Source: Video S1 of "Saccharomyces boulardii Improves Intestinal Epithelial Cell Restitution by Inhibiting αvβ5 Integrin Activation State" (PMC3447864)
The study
The authors scratch monolayers of the human colonic adenocarcinoma line HCT-8/E11, used as a model of intestinal epithelium, and test how medium conditioned by the yeast (supernatant, no yeast cells) affects the cells, and whether integrins, the receptors that bind cells to extracellular matrix, are involved.

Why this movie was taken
It is the supernatant-treated condition of the wounding assay, with no blocking antibody mentioned; a companion movie adds an antibody that blocks the αv integrin subunit. A differentiated monolayer was wounded with a sterile toothpick and incubated with supernatant diluted 1/8, in a chamber with controlled temperature and CO2. Single panel, transmitted light (the paper calls these images phase contrast), no fluorescent marker, 10× objective. One image every 5 min for 5 h (61 frames). No clock or scale bar is visible in the first and last frames.

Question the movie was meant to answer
What do the cells bordering the wound, and the wound itself, do over 5 h in the presence of the yeast supernatant?

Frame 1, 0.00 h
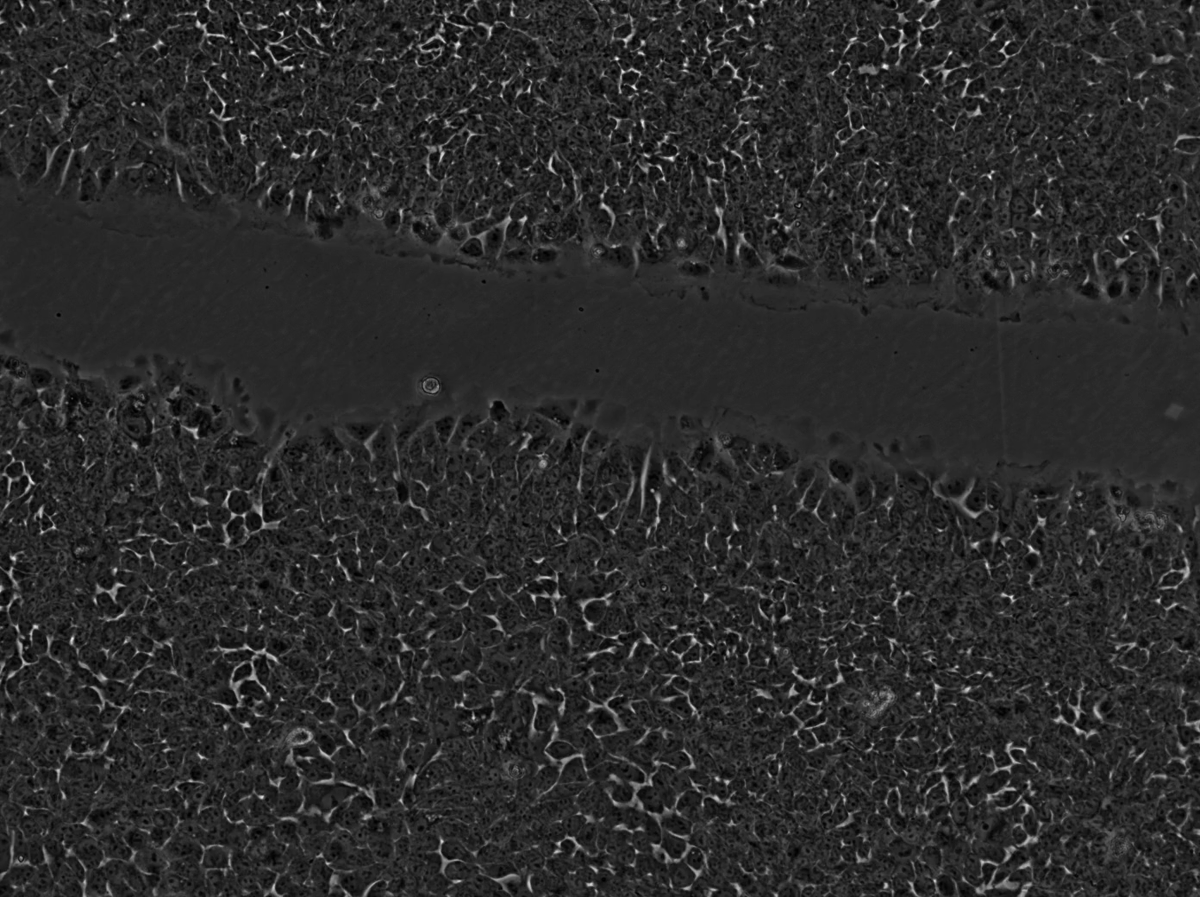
HCT-8/E11 cells form an epithelial sheet, each cell held to its neighbours by junctions and to the matrix beneath by integrins. The toothpick has removed a strip of that sheet, giving the border cells a free edge. In other wounded epithelia, such cells repair the gap by restitution: Rac- and Arp2/3-driven actin polymerization pushes out lamellipodia, new integrin adhesions give them traction, and junctions pull the followers along. This needs little proliferation, and 5 h is short for division to contribute much. The experiment asks how factors secreted by the yeast affect this migration, with αv integrin as a candidate adhesion receptor in the companion movie.

At present the wound is open along its whole length, with two nearly parallel margins and only an isolated round cell or remnant in it. Behind them the sheet is densely packed, with phase-bright boundaries where cells are probably thick or slightly separated. The border cells already seem to be responding: many boundaries near the margin are stretched toward the gap, and thin, flat, low-contrast material lies ahead of the dark cell bodies. This is probably early lamellae, although torn cell or matrix remnants could contribute, and scratching itself could have stretched the cells. One frame cannot show movement, or any effect of supernatant without an untreated control.

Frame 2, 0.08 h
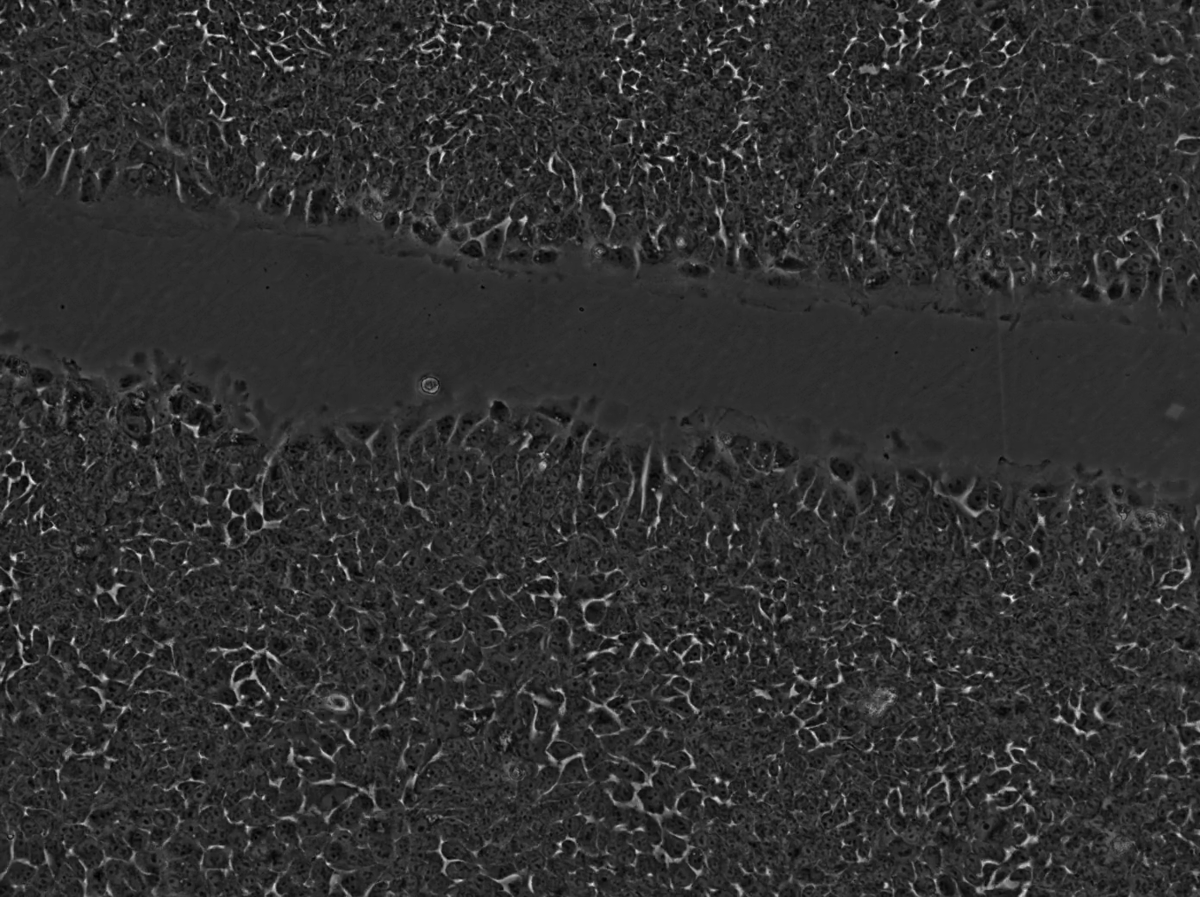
The border cells have not measurably advanced in these 5 min: both margins keep their course, the wound is as wide as before, and the same stretched boundaries point into it. This fits the pace of restitution. In other epithelial sheets, edges typically advance by micrometres to a few tens of micrometres per hour, so one interval would yield a step too small to resolve here. The thin material ahead of the cell bodies shows only slight local changes in contrast, which could be membrane ruffling or shifting remnants, so whether it is active lamella remains open.

Deep in the sheet, the cell mosaic holds its pattern, so junctions and matrix adhesions are keeping neighbours in place. One bright, ring-like body has moved about two cell widths over these stationary cells, toward the wound. It is probably a detached cell or remnant drifting on top rather than a migrating member of the epithelium. The round body in the wound has barely moved, so it may be loosely attached.

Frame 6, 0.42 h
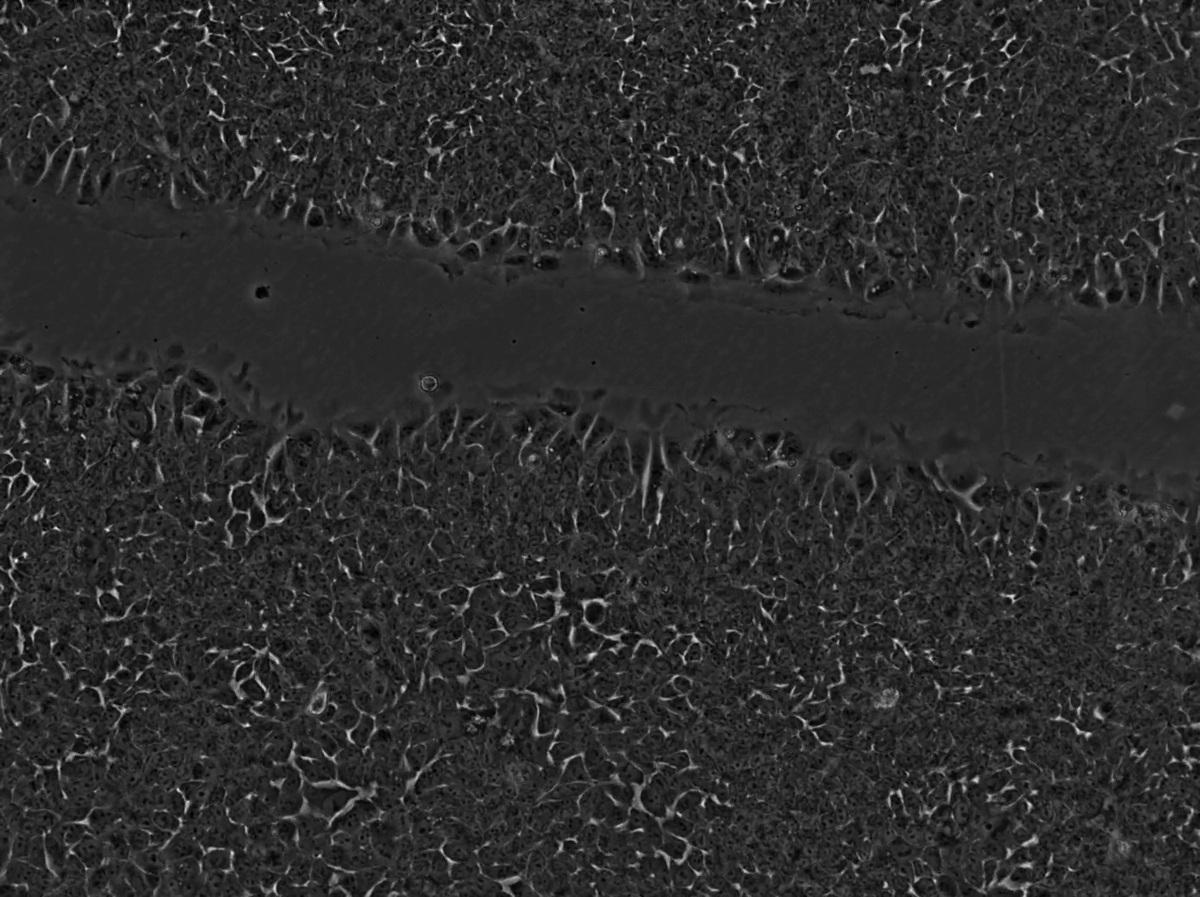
The border cells are beginning to spread into the wound, slowly and from both sides: each margin has gained about a quarter of a cell width, and the gap is nearly a tenth narrower. Along parts of the lower margin, including near the round body, thin, low-contrast sheets reach further ahead of the dark cell bodies. This favours the earlier reading of at least some of this material as lamellae: actin-driven protrusion would come first, with cell bodies following once adhesions give traction.

Behind the edge, the mosaic is recognisable and deep cells stay in place, but two cells in the lower sheet have probably divided. One on the left by 0.33 h and one on the right by 0.42 h had been round, with a bright rim; each was replaced within about 5 min by two smaller dark profiles with a bright cleft between them. That is what mitotic rounding followed by cytokinesis would look like, so this differentiated sheet still contains cycling cells. The ring-like body now stays over one small area while changing orientation, so it is probably loosely tethered rather than drifting freely.

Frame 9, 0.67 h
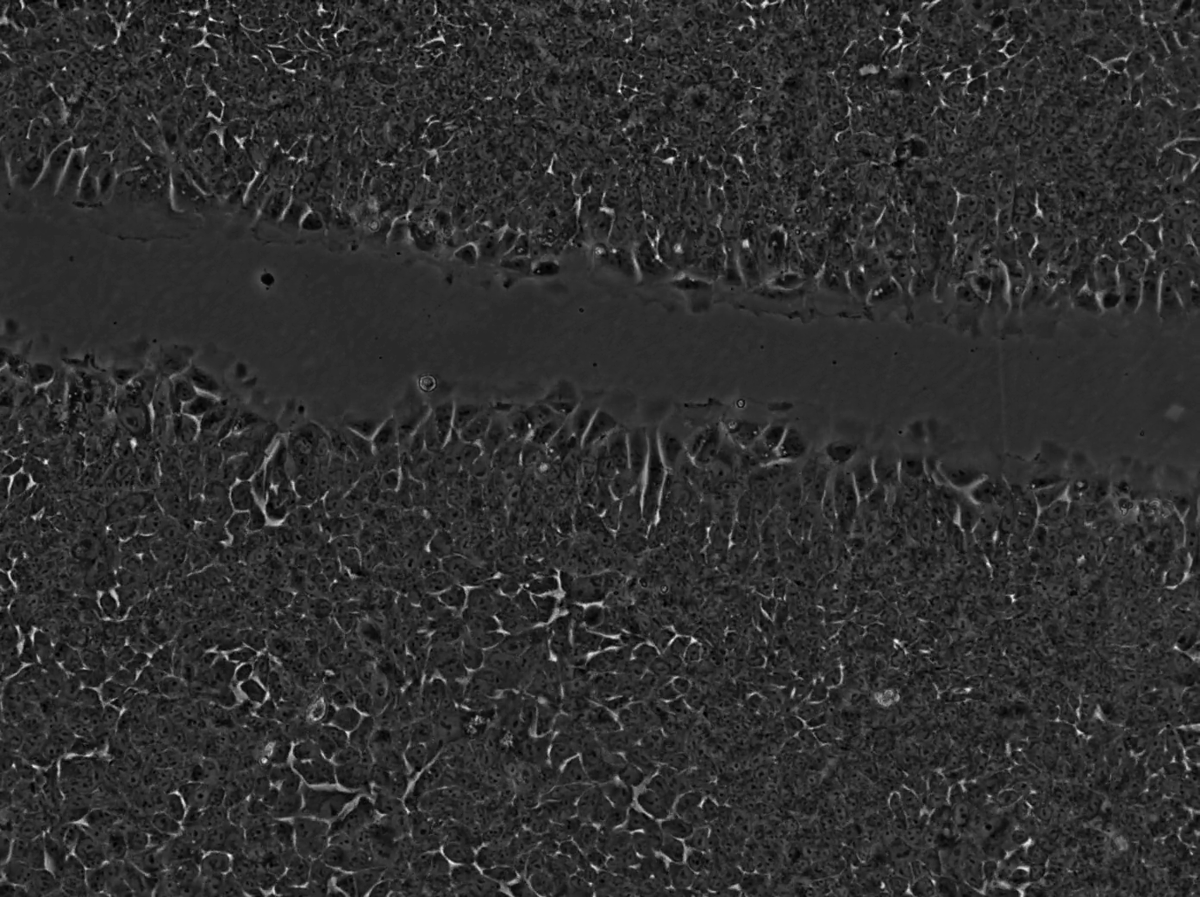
The border cells are extending their lamellae further and the sheet has begun to gain ground: the wound is now about 15% narrower than at the start, with both margins contributing and the lower one slightly ahead. Thin, rounded sheets stand out more clearly beyond several dark cell bodies of the lower margin, so active protrusion explains this material better than torn remnants do. The jagged dark line just ahead of part of the upper margin is probably residue of the scratch rather than a cell front.

Just behind the lower margin, long bright boundaries remain aligned toward the gap. They fit tension passing from leading cells to followers, though thickness or slits between cells could give the same contrast.

Deeper in, on both sides of the wound, the bright boundaries between cells are thinning, with about a quarter of their area lost since the start. Cell interiors stay sharp, so cells are probably flattening or closing up against their neighbours across the sheet, although a slow focus change cannot be ruled out. The loosely tethered body has stayed nearby, and a second has appeared beside it, apparently drifting over the sheet. Neither reports epithelial migration.

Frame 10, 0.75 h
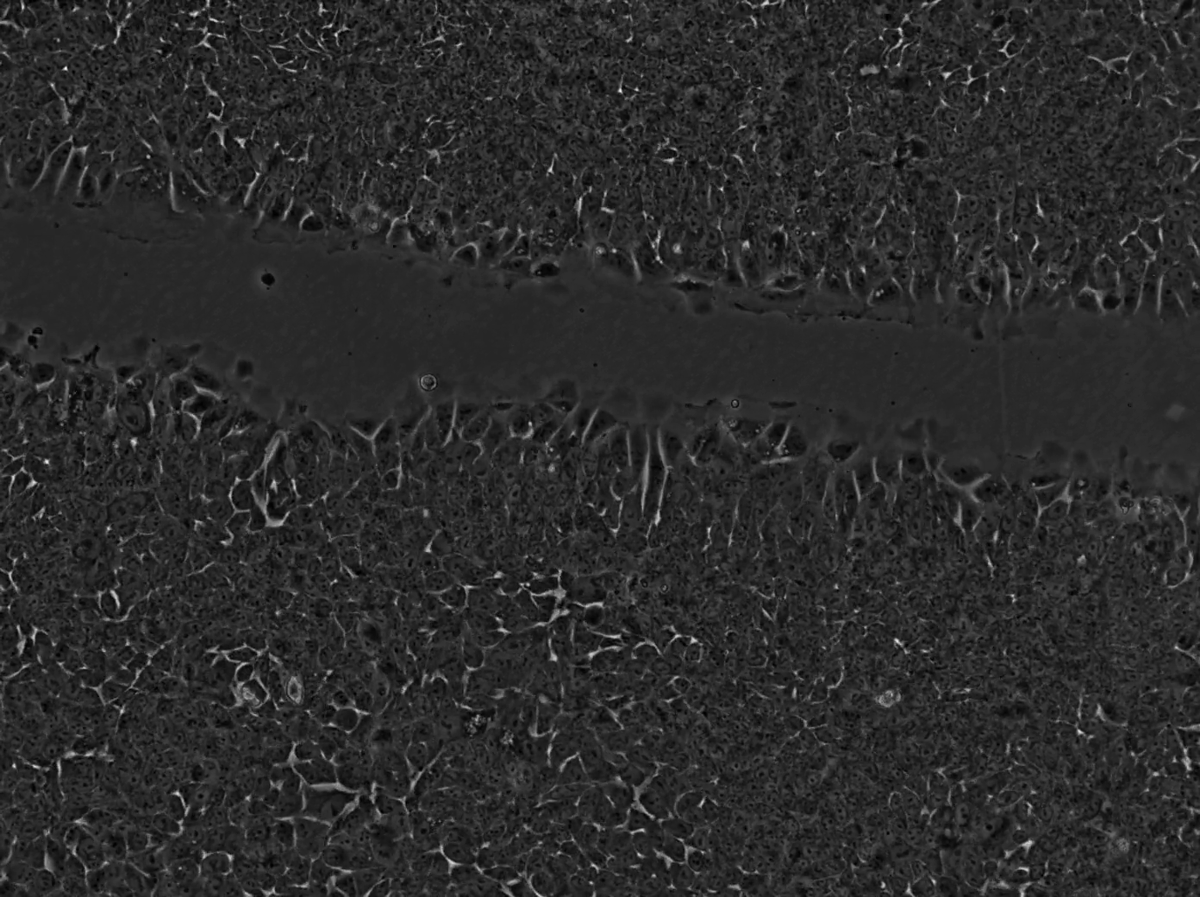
The border cells keep their protrusions out, but the sheet takes no resolvable step in these 5 min. Along the lower margin, the rounded lamellae have nearly the same outlines, and the long boundaries behind them keep their positions and wound-facing alignment. Any actin-driven extension is therefore either too slow to resolve over one interval or largely offset by retraction. Persistence at least suggests that these sheets are anchored rather than fleeting ruffles.

One boundary just behind this front has become a brighter, cup-shaped rim beneath a cell. That cell may be thickening, or a slit may be opening as neighbours pull; one interval cannot separate these. It runs against the general trend, because bright boundaries are still thinning deep in both sheets, as if most cells were flattening or closing against one another; part of the drop over this one interval may be illumination.

Deeper in, both bright bodies have moved toward the wound over a mosaic that stays put, the second by a few cell widths. Earlier I called the first loosely tethered, but its renewed shift makes weak or intermittent attachment more likely. The round body in the wound remains in place.

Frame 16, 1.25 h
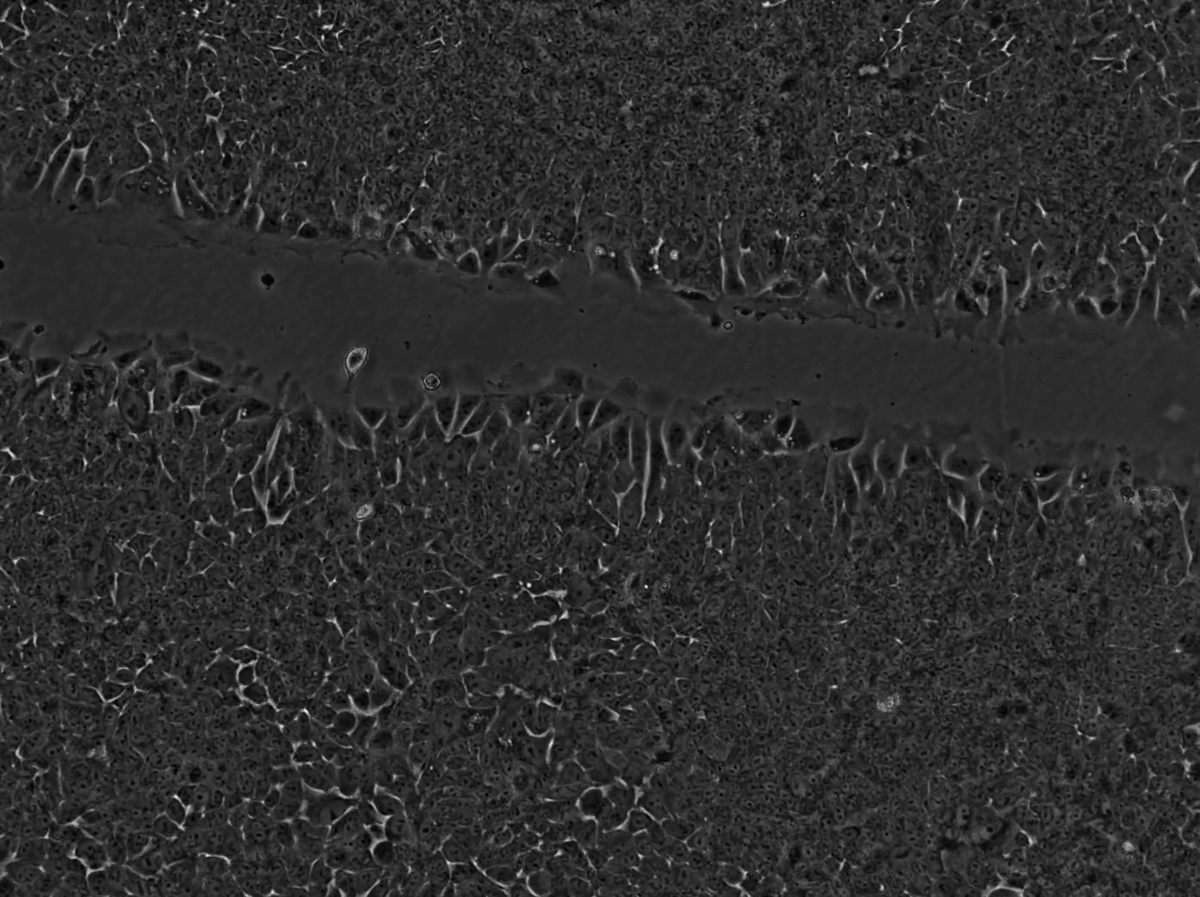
The border cells now carry their bodies into the wound. Dark cell bodies on both margins sit about one cell width further in than at the start, lamellae along the lower margin reach further, and the gap is more than a quarter narrower. Probably, lamellar adhesions now supply enough traction to bring bodies forward. The rows behind creep the same way, more slowly with depth, until no movement is detectable beyond about six rows, so the pull or the migration cue reaches only part of the sheet. Some long pairs of boundaries behind the lower front are reduced and a new V-shaped one has formed, so cells are rearranging contacts while staying cohesive.

Deeper in, bright boundaries have thinned on both sides of the wound and now cover about half the area they did at the start, which suggests general flattening or slit closure. One cell in the lower sheet ran the other way: it stood round and dark, then by 0.83 h had been replaced by two profiles with a bright cleft, as in a division.

The two bright bodies have travelled toward the wound at unequal speeds. The first crossed the margin and then nearly stopped in the gap, trailing a thin tail that swung; the second slowed within the sheet. The tail probably tethers a loosely held cell that drifts, although active crawling by a single cell cannot be excluded.

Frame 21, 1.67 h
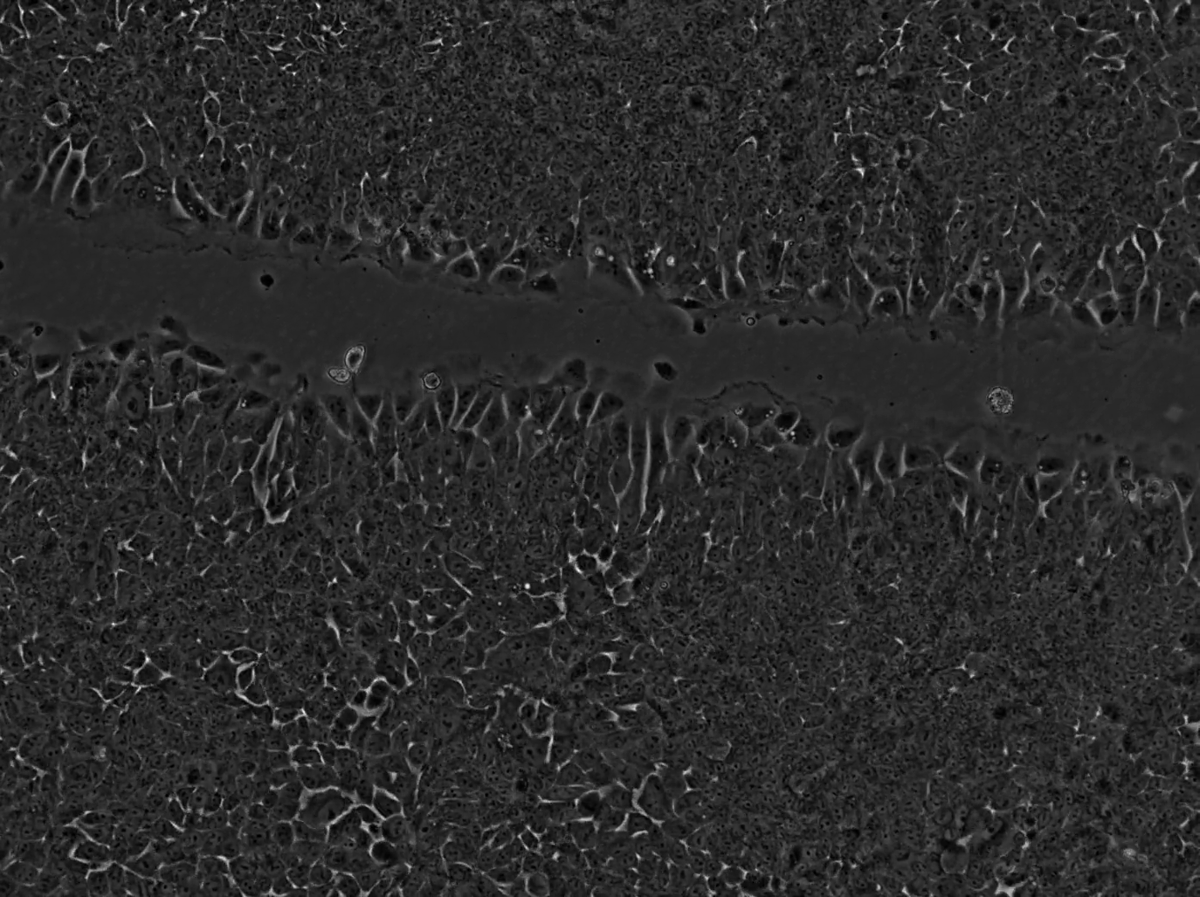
The border cells are carrying their bodies slowly but unevenly into the wound, with the lower front advancing more clearly. Ahead of part of it, a jagged dark line has bowed progressively into an arch, as if spreading lamellae are pushing or peeling scratch residue from the substrate. The upper margin has gained less. Behind the lower front, the long wound-facing boundaries persist, so leaders and followers remain coupled.

Deeper in, a cluster of cells acquired bright rims within about 5 min and kept them. Probably they contracted or rounded up, opening slits between neighbours; tension from the front is possible, but the event is too local to show it.

The second bright body has joined the first in the gap, and a larger granular one has crossed the sheet in uneven leaps, nearly stopping once over the wound. This favours passive drift and capture on the exposed surface over crawling. A dark body that appeared abruptly in the gap is probably also a loose remnant, not a leading cell.

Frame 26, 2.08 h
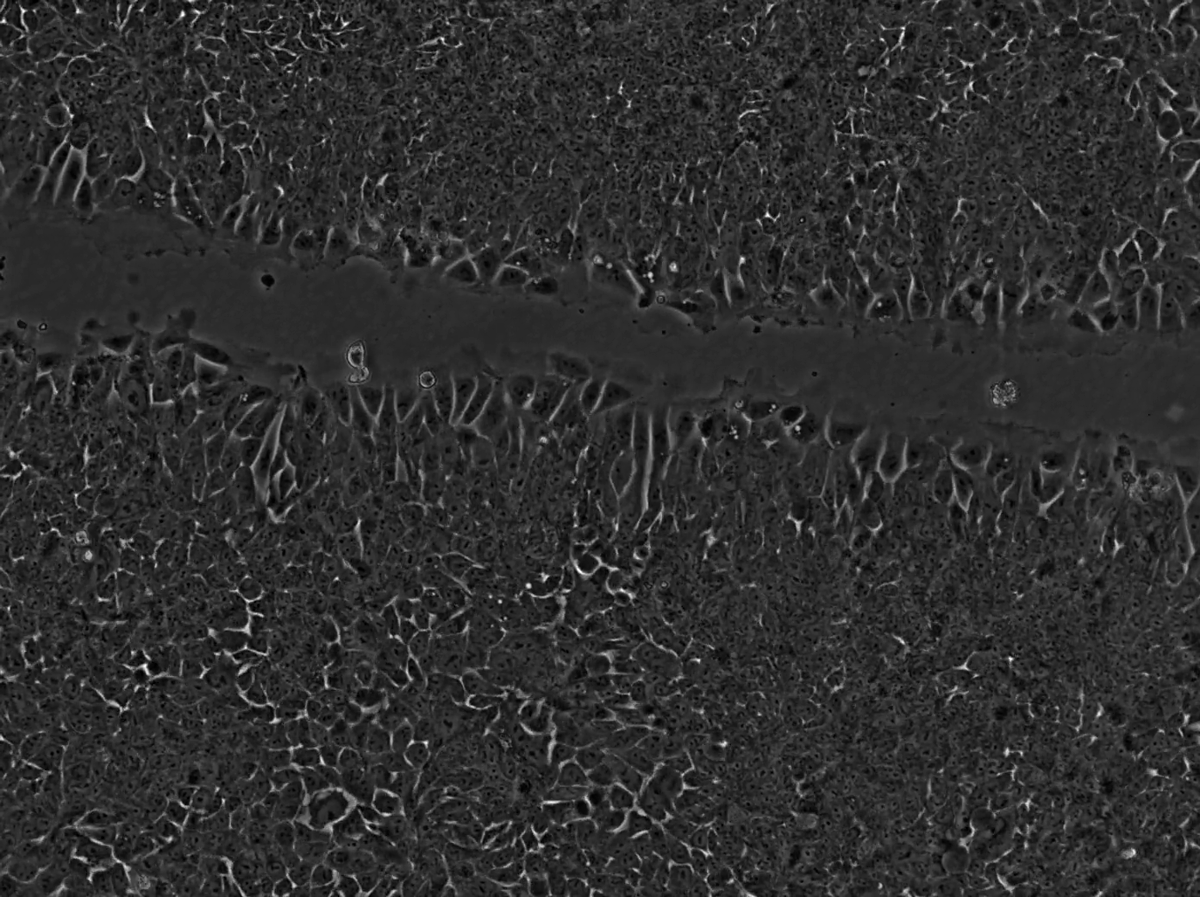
The border cells continue their steady, uneven advance, and the gap is now more than 40% narrower than at the start. On the lower front, one cell that was compact and dark has become broader and paler, with flat material extending between it and its neighbours. Shallow, rounded lamellar edges also stand out along parts of the upper margin. The long wound-facing boundaries persist, so leaders probably still pull on followers through intact junctions.

The arched dark line has collapsed and is now a jagged remnant at the lower front. This supports residue that peeled or snapped, rather than a cell edge. The dark body left the gap abruptly and now sits against the upper margin, as expected of a loose remnant.

Deeper in, several cells are probably dividing. In a cluster of round, dark, bright-rimmed cells in the lower sheet, two became pairs of smaller dark profiles at 1.75 h, which then lost their contrast as daughters would on flattening; others split at 2.00 and 2.08 h. Rounding and re-spreading for mitosis therefore explains some of the rims that come and go. Separately, bright boundaries have begun to brighten again over both sheets, so cells are thickening or slits opening more generally. A fresh pair of bright bodies drifted over these cells toward the wound.

